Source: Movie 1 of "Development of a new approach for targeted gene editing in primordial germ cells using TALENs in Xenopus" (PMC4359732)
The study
The authors inject fertilized Xenopus tropicalis eggs with mRNAs encoding TALENs (nucleases that cut a chosen gene, here tyrosinase, needed for melanin pigment). The mRNAs carry the 3' untranslated region of the germ plasm gene DEADSouth ("DS"). The authors test where the target gene becomes modified in the resulting frogs and their offspring.

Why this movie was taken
It documents the injection technique. A fertilized, dejellied egg is injected with TALEN-DS mRNA in the cortical region of the vegetal pole. In the methods, each injection is 4 nl (TALEN-DS mRNAs at 2 or 0.2 ng/µl each, with EGFP-DS mRNA at 25 ng/µl), with eggs in 6% Ficoll, 0.1×MMR and 0.1% BSA. The view is a single colour panel, apparently ordinary light on a blue background; no fluorescent signal is shown. No clock or scale bar is visible in the first and last frames, and frame interval, playback speed and the exact mRNA dose filmed are not stated.

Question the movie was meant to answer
How is the egg handled and positioned, where and how is the mRNA delivered, and does the egg's appearance change during the procedure?

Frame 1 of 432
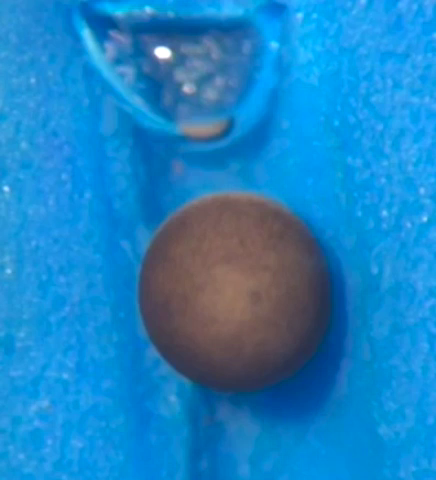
The system is a single fertilized *Xenopus tropicalis* egg, still undivided. Its melanin granules sit in the cortex of the animal hemisphere, while the heavier, yolk-rich vegetal half is pale. After fertilization the egg can turn inside its envelope, so gravity brings the animal side up. The brown, pigmented face toward us, with no pale yolk in view, fits that settled state and means the vegetal pole is hidden underneath.

From other work, the vegetal cortex holds the germ plasm, maternal RNAs and mitochondria inherited by the future primordial germ cells. Injecting there should place TALEN mRNA near that material. The DEADSouth 3' UTR is meant to favour the message's persistence and translation in germ cells, while somatic cells clear or repress it. The melanin seen now is maternal, so tyrosinase editing could not alter it during this movie.

The egg rests in a groove, round and smooth-edged, with no cleavage furrow, leak or wound. The pale patch near the centre of the animal face is probably where the meiotic spindle displaced pigment; the small dark spot beside it could be a sperm entry point or a local pigment cluster. No needle has visibly entered, so this is the pre-injection baseline.

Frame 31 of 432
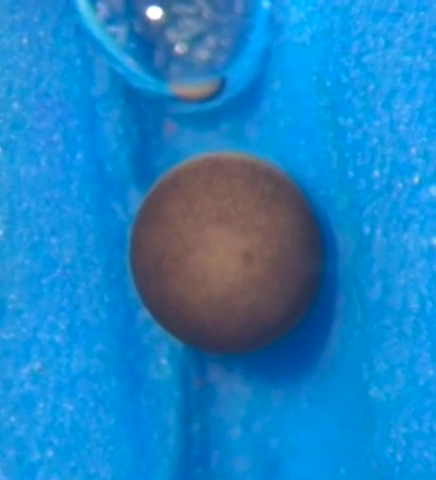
The egg did not visibly change: it is still an undivided cell at rest, with its animal pole up and its vegetal injection target hidden beneath. It shifts together with the groove and everything around it, so the dish or view moved rather than the egg. The dark spot keeps its place beside the pale central patch, and both stay put on the animal face, so the egg has neither rolled nor tilted.

The stable pigment pattern and smooth, round outline also argue against a strong cortical contraction here. In *Xenopus* eggs, activation or wounding makes the actomyosin cortex contract and draws pigment inward, but small or slow movements could escape this view. Slow shifts of cortex against cytoplasm, as in cortical rotation, cannot be judged from the surface pigment alone.

No needle has touched the egg. To expose the vegetal cortex, the operator will probably have to turn it.

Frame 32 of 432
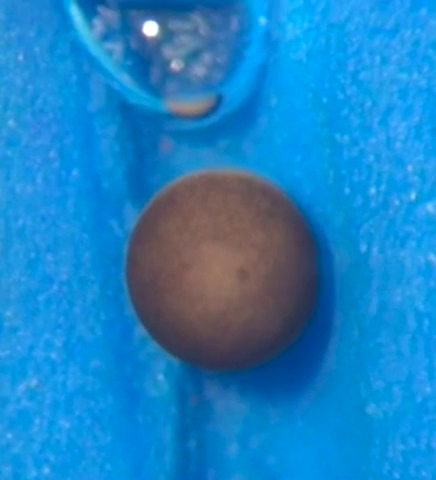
The egg did not visibly change between these two neighbouring frames: it is still one undivided, uninjected cell, and it travels together with the groove beneath it, so the dish or the view was displaced rather than the cell.

The egg keeps its round outline through this shift, and the pale patch and dark spot hold their spacing on the animal face. The egg therefore neither rolled nor visibly deformed while being moved, and its vegetal cortex, where the mRNA is to go, still faces down. One frame step is probably too short to reveal slow cortical or cytoplasmic movements, so this stillness says little about the activity inside.

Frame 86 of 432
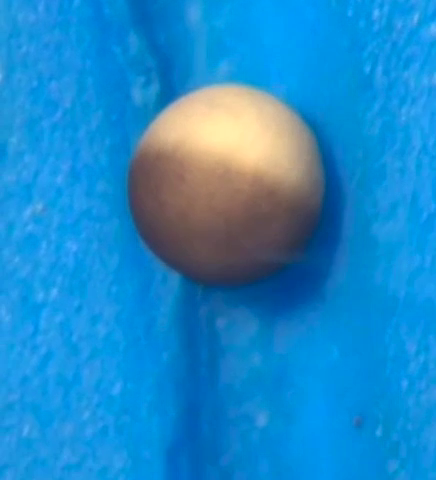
The egg has been rolled onto its side, bringing its pale, yolk-rich vegetal hemisphere and the injection target toward us. After resting animal side up, it turns quickly in the later part of the interval: a pale cap rises over one margin and grows to nearly half the visible face. The dark spot and pigment texture travel toward the opposite edge, and the egg shifts along its groove, as in rolling. Cortical rotation in *Xenopus* is far slower and covers only about 30°, so this is handling rather than the egg's own movement. A faint line at its flank may be a fine tool.

The smooth outline and clear pigment border suggest that the cortex was carried intact. The vegetal pole itself is probably still near the far margin. From other work, Ficoll shrinks the perivitelline space, which would help keep gravity from righting the egg. No puncture, leak or furrow is visible.

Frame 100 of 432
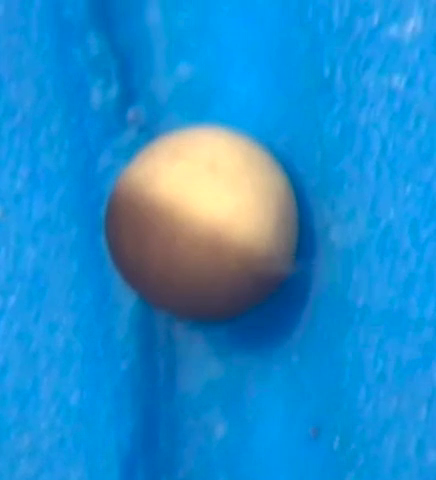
The egg has been rolled a little further, so its vegetal hemisphere now makes up about half of the face toward us. Most of the turn comes early, while the faint tool lies against the pigmented flank. Once no tool is visible beside it, the egg tips back about 5°, bringing pigment back into view, and is then turned forward again by slightly more. In the last step, as the tool slides up the flank, it tips back once more. Each reversal comes with a shift of about 5% of the egg's diameter back along the groove, so the whole egg, probably with its envelope, is rolling back when support eases. The dense yolk may be pulling the animal side up, or the egg may simply be rolling off the tool. A shrunken perivitelline space would hinder turning inside the envelope, but not this.

The flank now shows a small angular corner where the tool meets the pigmented side near the border. The tip is probably pressing on the envelope and cortex, or merely overlapping the edge. Contact on the animal side, away from the vegetal pole, suggests positioning rather than injection. The sharp pigment border and otherwise round outline argue against cortical tearing, and no leak or furrow is visible.

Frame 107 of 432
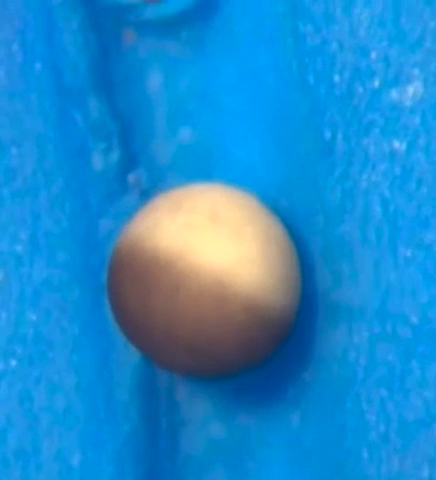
The egg tips back slightly toward animal side up as the tool leaves its flank, and it regains a smooth, round outline. The pigmented cortex grows from about half to a little more than half of the visible face, a turn of roughly 5°, while the egg shifts slightly back along the groove, as a small backward roll would require. Yolk weight acting on the whole egg or simple loss of the tool's support could cause this; it is far too quick and too closely tied to the tool for cortical rotation.

The angular corner near the pigment border shrinks almost at once, lingers as a slight kink, and is gone by the end. If the tip was really pressing in, the tense actomyosin cortex and the surrounding vitelline envelope probably sprang back elastically; if it only overlapped the edge, its withdrawal alone explains the change.

Either way, the contact leaves no lasting mark: no cytoplasm or yolk escapes, and no pigment gathers at the site as might be expected if a cortical wound were contracting closed, although this interval may be too short to show that. This supports positioning rather than injection.

The vegetal half still takes up nearly half of the face toward us, so any righting is only partial. Most of the displacement is shared with the groove, so the view or dish moved much more than the egg.

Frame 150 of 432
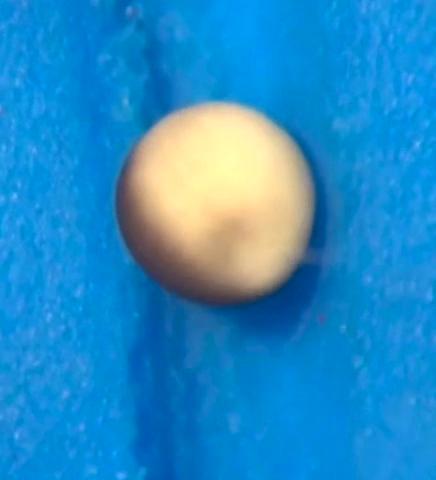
The egg is rolled further, so its pale, yolk-rich vegetal hemisphere now fills most of the face toward us and the pigmented animal cortex is reduced to a crescent along one margin. It first sways by only about 5°, tipping a little further back toward animal side up and then recovering, so dense yolk does not carry it steadily upright. It then turns quickly late in the interval and advances along the groove in the direction its upper surface moves, as a rolling ball would. With a faint tool at its flank by the end, this is manipulation rather than cortical rotation, and it supports the earlier reading of positioning. The vegetal pole is probably now well exposed.

As it turns, a diffuse dusky patch appears on the vegetal face and darkens. The tool could be denting the cortex or overlying it; alternatively, the patch could be natural greyish mottling carried into view. It is not evidence of germ plasm or delivered mRNA, neither of which is labelled here. The border beside the tool looks slightly flattened, but no leak or clear puncture is visible.

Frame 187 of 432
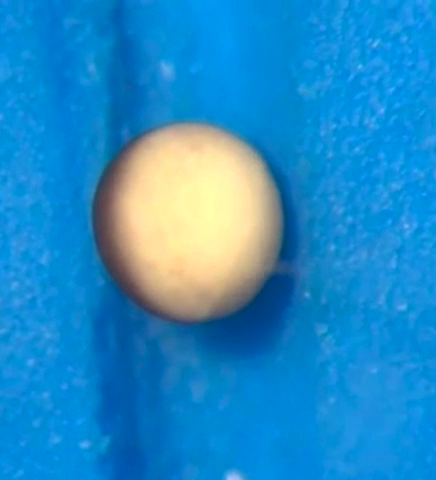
The egg finishes its roll and then stays still, with the pale vegetal cortex facing us and the pigmented animal cortex reduced to a narrow crescent along one side. The turn comes early, while the tool slides along the lower flank. Afterwards the crescent and the faint brownish flecks on the vegetal face barely move, so the dense yolk is not visibly righting the egg, though the tool beside it may be holding it in place.

The dusky patch moves toward the tool and the margin, then disappears. This favours a shaded dent in the yielding cortex and envelope that sprang back, although mottling carried out of view by the roll remains possible. The border beside the tool stays flattened with a small corner, probably from continued gentle pressure.

No puncture, leak or pigment gathering is visible, so delivery is not shown. A 4 nl dose is probably only about 2% of the egg's volume, so swelling would be too slight to reveal it.

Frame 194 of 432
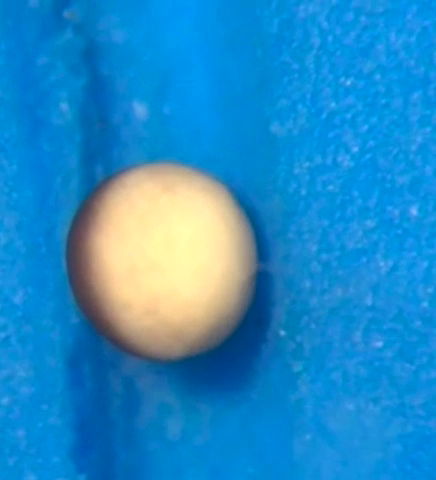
The egg holds its pose, vegetal face toward us, while the tool's contact shifts along its flank from below to almost opposite the pigmented crescent. The egg and groove travel together past the tool, so the dish or view was moved. The crescent and brownish flecks keep their places on the egg, so it neither rolls under the sliding contact nor visibly rights itself. Its pose therefore probably does not depend on one fixed point of pressure: groove friction and the shrunken perivitelline space may also hold it, though the tool never clearly leaves.

The flattened lower flank rounds out as the tool passes, and only a slight kink remains at the new contact. This supports gentle elastic denting of cortex and envelope rather than a wound. The tool may now be lining up with the vegetal region, but no entry, leak, pigment gathering or change in egg size is visible, so delivery is still not shown.

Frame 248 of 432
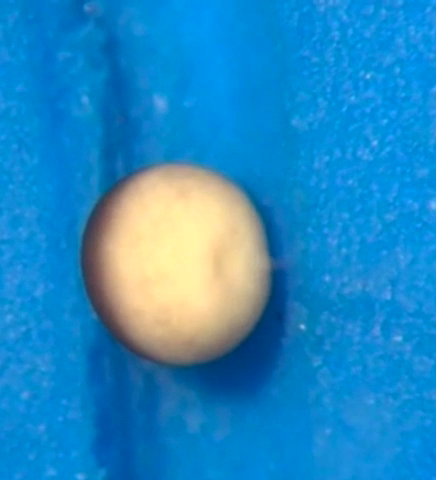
The needle is now visibly straining the egg's vegetal surface, probably at or just before cortical entry. The egg first holds its pose, with the tool against the flank opposite the pigmented crescent. Then a shallow dusky hollow appears late on the vegetal face, inward from that contact, and becomes more distinct. The crescent and brownish flecks keep their places, so this mark forms where it lies rather than being carried in by a roll, which strengthens the dent reading of the earlier, similar patch.

The vitelline envelope and actomyosin cortex probably resist the tip and pucker before or while it passes through. If the pigment border marks roughly the equator, the hollow lies near the vegetal pole, where germ plasm is expected. The paler zone between hollow and flank could be bulging cortex or displaced yolk, but neither injected fluid nor mRNA can be identified. No leak, pigment gathering or swelling is visible, so penetration and delivery remain unproven.

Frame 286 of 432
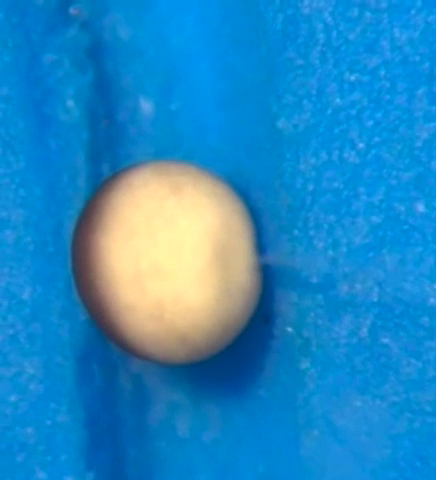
The vegetal surface springs back from its first indentation and is then pressed in again. The dusky hollow fades early, leaving a smooth pale face with only a slight kink where the needle meets the flank. Later a broader, softer-edged shaded area forms closer to that contact and deepens, while the flank around the needle flattens. The crescent and flecks barely move on the egg, so this is local deformation rather than rolling.

The first recovery could mean the needle eased back, or that it pierced the vitelline envelope and cortex and released their tension. Without a visible hole or leak, these cannot be separated, so my suggestion of imminent entry at the first hollow was too confident. The second dent is probably renewed pushing by the needle against the elastic envelope and actomyosin cortex, with soft yolky cytoplasm yielding beneath. Injected fluid would more likely bulge the surface than flatten it, but 4 nl might not show, so delivery remains unproven.

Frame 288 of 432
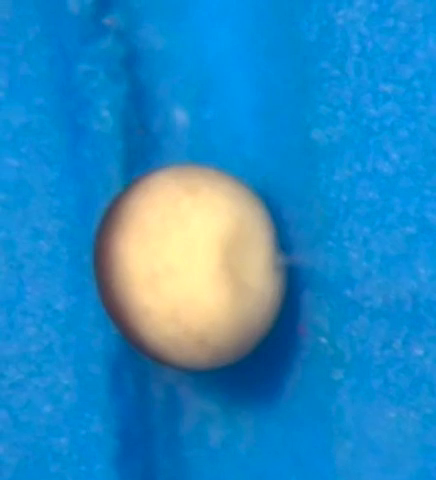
The needle presses further into the vegetal flank, and the egg's surface buckles more sharply around it. The soft shaded area becomes a hollow with a distinct curved inner edge, and a small notch forms where the needle meets the margin. The brownish flecks and pigmented crescent keep their places on the egg, so the dent deepens in place rather than being carried in by a roll.

The egg also shifts slightly relative to the groove, away from the needle, while the needle gains a little on the egg. Part of its push therefore probably moves the whole cell and part indents it, although parallax could contribute as the view moves. This supports the earlier reading of renewed pushing: the vitelline envelope and cortex are probably still transmitting load over a broad area.

The notch could be the puncture site or simply the deepest part of the dent. No sudden recoil, leak or swelling is visible, so entry and mRNA delivery remain unproven.

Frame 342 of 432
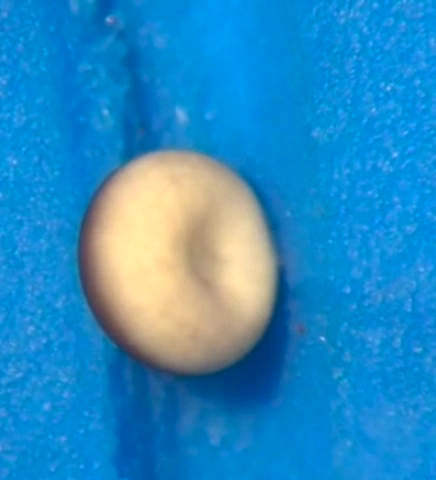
The needle now loads the vegetal cortex most strongly so far, and the whole egg deforms. The hollow moves inward from the flank and becomes a deep trough, fastest in the middle of the interval, then looks slightly shallower at the end. The pigmented crescent remains along the opposite side, so there is no major roll, although the egg is pushed away from the needle within the groove.

The egg's outline also spreads, mainly along the groove, while the groove keeps its scale. A 4 nl dose is too small to explain this; the near-constant volume of yolky cytoplasm is probably displaced sideways as the vegetal face is pushed down. The pale bulge between trough and flank fits this.

The trough's inward position suggests that the nearly transparent needle crosses above the flank and presses nearer the vegetal centre, so the marginal notch is a less likely puncture site than I suggested. The slight easing could reflect piercing or reduced pressure; with no abrupt recoil or leak visible, entry and mRNA delivery remain unproven.

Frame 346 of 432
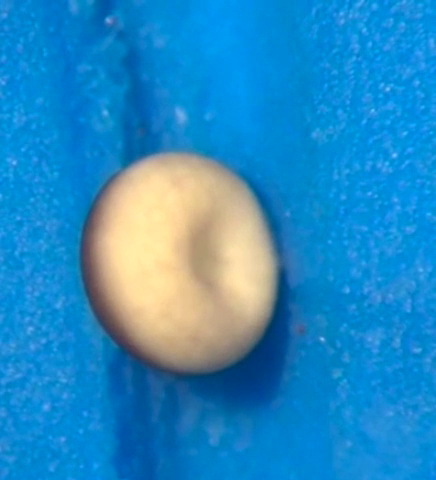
The vegetal surface stays under load, easing only slightly. The deep trough persists nearer the vegetal centre, but its tapering end softens and the hollow edges back toward the needle-side flank. The pigmented margin draws in a little the same way while that flank and the groove barely move, so the egg's spread outline narrows slightly, with no roll. These shifts are small, but they continue the easing that began at the end of the previous interval.

The needle is probably being held nearly still or withdrawn very slightly, letting the vitelline envelope and cortex recoil a little and the displaced yolky cytoplasm flow back. A sudden puncture would be expected to release tension more abruptly, although a sealed entry around a fine needle could leave the dent in place. A pause for injection would look much the same. No leak, local bulge or pigment gathering is visible, so mRNA delivery remains unproven.

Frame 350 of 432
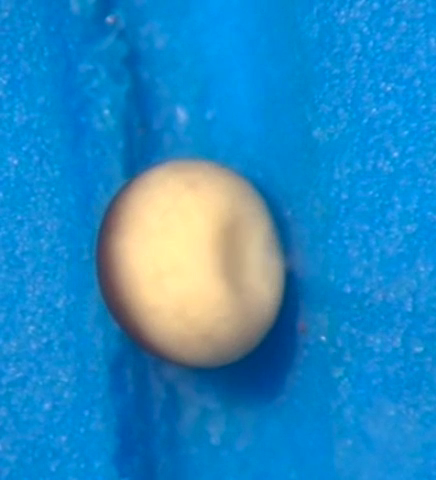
The vegetal surface is now clearly unloading, and the egg recovers much of the shape it lost under the needle. The trough retreats toward the needle-side flank and becomes a broader, shallower band. Meanwhile the egg's outline shrinks both along and across the groove, whose scale is unchanged. At constant volume, the yolky cytoplasm is probably flowing back from the sides and raising the face toward us as the envelope and cortex relax.

The change is steady rather than one abrupt snap, so gradual needle withdrawal now seems likelier than the nearly still needle I suggested earlier. The egg's pigmented far margin draws in by about 8% of its diameter, while the needle-side flank advances only about 3%. Most of the apparent shift toward the needle is therefore the spread cell recoiling, with a small movement of the whole egg. That small movement could be rebound from the groove wall or a pull from a needle gripped in the cortex; only the latter would imply entry. The pigmented crescent shows no major roll, and with no leak or visible hole, mRNA delivery remains unproven.

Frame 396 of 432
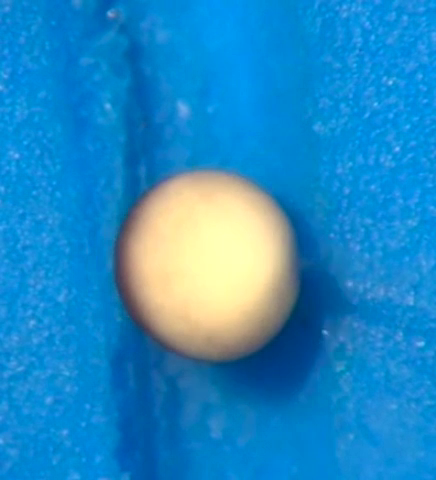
The needle's load on the vegetal surface is now fully released, and the egg rounds up. The trough first retreats to a shallow shaded band beside the needle, which fades only slowly and lingers through most of the interval. It then vanishes abruptly near the end, so the steady withdrawal I described earlier was really partial unloading, a near-hold and a quick release. That hold could be when mRNA was expelled, but no fluid is seen.

As the dent disappears, the egg shortens along the groove to a nearly circular outline, probably because cortical tension and the vitelline envelope pull the displaced yolky cytoplasm back. The egg also jumps toward the needle, and its shadow tapers to a point there. The retreating needle is probably tugging cortex or envelope into a small tent, which strengthens the case for entry, though elastic rebound or the needle's own shadow could contribute. The pigmented crescent stays on the opposite side, with no leak or pigment gathering visible.

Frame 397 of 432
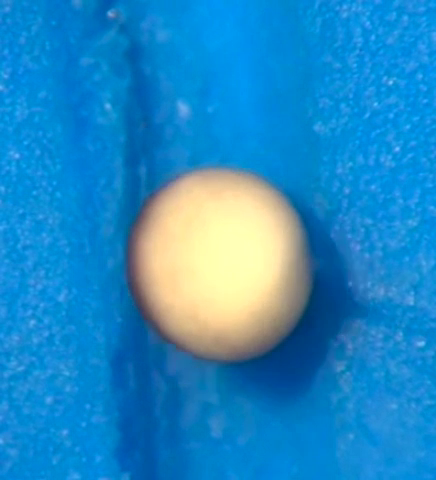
The egg is being carried further toward the retreating needle, probably because its vegetal cortex or vitelline envelope still grips the shaft. In this single step it moves by about a fifteenth of its diameter while the groove stays put, so this is true movement of the cell. Free rolling over that distance would widen the pigmented crescent on the trailing side, but the crescent narrows slightly instead. The egg therefore mostly slides, with a small turn the other way, as expected if it is held and pulled.

The pointed end of its shadow advances with it, which fits a small tent of surface still attached to the needle. Continued travel after the dent has vanished makes simple rebound from the groove wall less likely, though one step cannot exclude it. Needle-side shading broadens slightly, perhaps from stretched surface or the changed position under the light.

The outline stays nearly round, without leak or pigment gathering. Needle entry is therefore better supported, but mRNA delivery is still not seen.

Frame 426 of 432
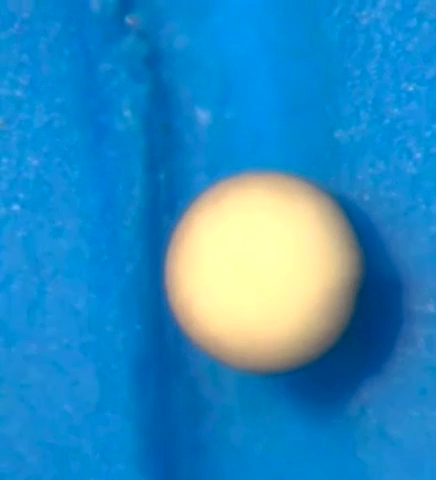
The needle's pull on the egg ends, and the egg then moves back the other way. It is carried quickly toward the needle at first, almost half its diameter relative to the groove, then pauses, reverses and returns about two-thirds of the way, mostly late. Most of the pigmented crescent disappears under the trailing margin during the outward journey, although free rolling that way would have exposed more pigment. The egg is therefore dragged, and the gripped flank was probably lifted as it was pulled. Its shadow also separates further from it, as if the egg were riding up the groove wall. That shadow is still pointed as the drag begins, but rounded during the return, which suggests that the grip was lost.

During the return, the remaining sliver of pigment almost vanishes, so the pale vegetal face points even more squarely toward us; this time the turn matches the direction of travel. Dense yolk righting the egg would bring pigment up instead. The egg is probably rolling back down the groove wall or being nudged by the needle.

A small bump with a kink beneath it appears late on the needle-side flank. It could be stretched cortex, renewed contact or a little cytoplasm bulging at a puncture; no free leak is visible. The outline is slightly wider, too much for 4 nl to explain, so delivery remains unproven.

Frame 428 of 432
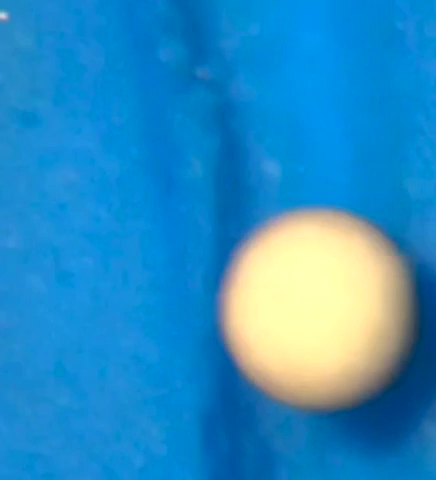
The egg shifts a little further in its groove and its vegetal surface looks smooth again. Relative to the groove it moves by about a tenth of its diameter, mostly in the first step: partly away from the needle side, continuing its return, and partly along the groove. The groove itself is displaced much further in the opposite sense, so the egg may simply be lagging as the dish is moved beneath it. A last bit of rolling or a nudge from the needle could add to this.

The small bump and kink on the needle-side flank are gone after one step. That favours briefly stretched cortex or envelope springing back, or lost contact, over a lasting bulge of cytoplasm at a puncture; softer focus could hide a very small remnant.

The pale vegetal face still points toward us, with no clear righting by dense yolk. The outline's size is essentially unchanged, with no visible leak. An open tear is therefore unlikely, but a tiny sealed puncture and mRNA delivery remain unseen.

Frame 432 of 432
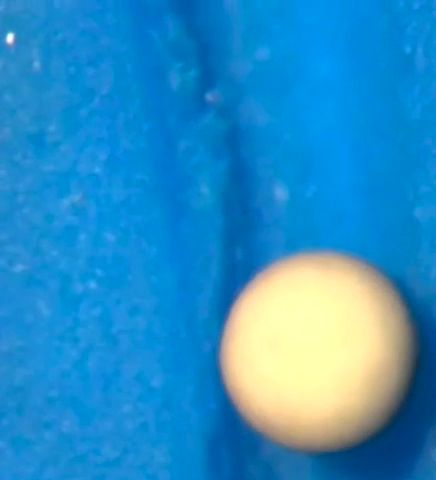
The egg comes to rest intact, with its pale vegetal face still toward us. Over the first two steps it moves about a tenth of its diameter along the groove, opposite to its last shift that way, then nearly stops. It is probably settling after the dish was moved, or being nudged once more by the needle.

A slight kink reappears on the needle-side flank and smooths away by the end. The earlier kink was either hidden by blur or contact was renewed. Its fading fits elastic recovery of cortex and envelope, or loss of contact.

A faint brownish spot becomes visible on the vegetal face as focus sharpens and then stays put. It is probably residual pigment, like the earlier flecks, though a small puncture mark cannot be excluded.

The egg ends round, unfurrowed and essentially unchanged in size, without visible leakage or pigment gathering. It has tolerated the handling mechanically, but mRNA delivery, translation and gene editing are not shown.

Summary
A fertilized *Xenopus tropicalis* egg is one large cell with a pigmented animal cortex and a dense, yolk-rich vegetal half, enclosed by an elastic vitelline envelope. From other work, frog germ plasm lies at the vegetal cortex and the *DEADSouth* 3' UTR directs protein synthesis in primordial germ cells (PMC3196704). The time per frame is unknown.

The egg rests animal side up in a groove (frames 1–32). A tool then rolls it on its side (by 86–99); it tips back by roughly 5–10° as the tool leaves (99–107), and is rolled further until its vegetal face is exposed (by 150–187). The needle dents that face near 248; the surface recovers and is pressed again (286–288). The dent becomes a deep trough, with the widest egg outline near 331, about 15% longer than at 288, probably because yolky cytoplasm is displaced sideways. The load eases slowly to 346 and faster to 350, lingers, then releases quickly just before 396. The egg is next carried toward the needle (396–406), probably because its surface grips the shaft. It then rolls part of the way back (by 426) and rests round, unfurrowed and without visible leakage (432).

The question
The movie answers partly. Handling is clear: a tool rolls the egg within its groove from animal side up to vegetal side exposed (frames 1, 107, 187). The needle approaches the flank opposite the pigmented crescent and presses the vegetal surface (286, 331, 350), which supports the intended site, although the exact pole and tip depth are not visible. The egg being dragged afterward (396–406) makes entry likely. Delivery itself is not shown: no fluid, local bulge or labelled mRNA appears, and 4 nl would barely change the egg's size. The egg's appearance changes through reorientation and temporary denting, with near-complete recovery of its round outline by 432.

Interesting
1. The vegetal surface yields deeply, unloads in stages, then releases abruptly (331–396). This could reflect a viscoelastic cortex, a resistant envelope, or simply needle motion. I am confident of the shape change and unsure of its cause. Force-recorded indentation, with and without the envelope or with actin and myosin inhibitors, would separate them.

2. The egg follows the retreating needle by almost half its diameter, then reverses (396–426). On the way out the pigmented crescent narrows, opposite to free rolling, so the egg is dragged. Cortex or envelope probably adheres to the shaft; I am moderately sure. Side-view imaging with membrane and envelope labels could show which, and whether the pull disturbs germ plasm, for example using labelled mitochondria or *DEADSouth* RNA.

3. The half-turned egg tips slightly back toward animal side up when the tool leaves (99–107), yet the vegetal-up egg later keeps its pose (187–248) and ends without righting, leak or pigment gathering. Yolk weight may roll the whole egg back, while Ficoll may stop it turning inside its envelope; any wound may be small or sealed. I have low confidence in all three. Comparing Ficoll levels, timing rotation, and imaging wound actin and calcium would test this.

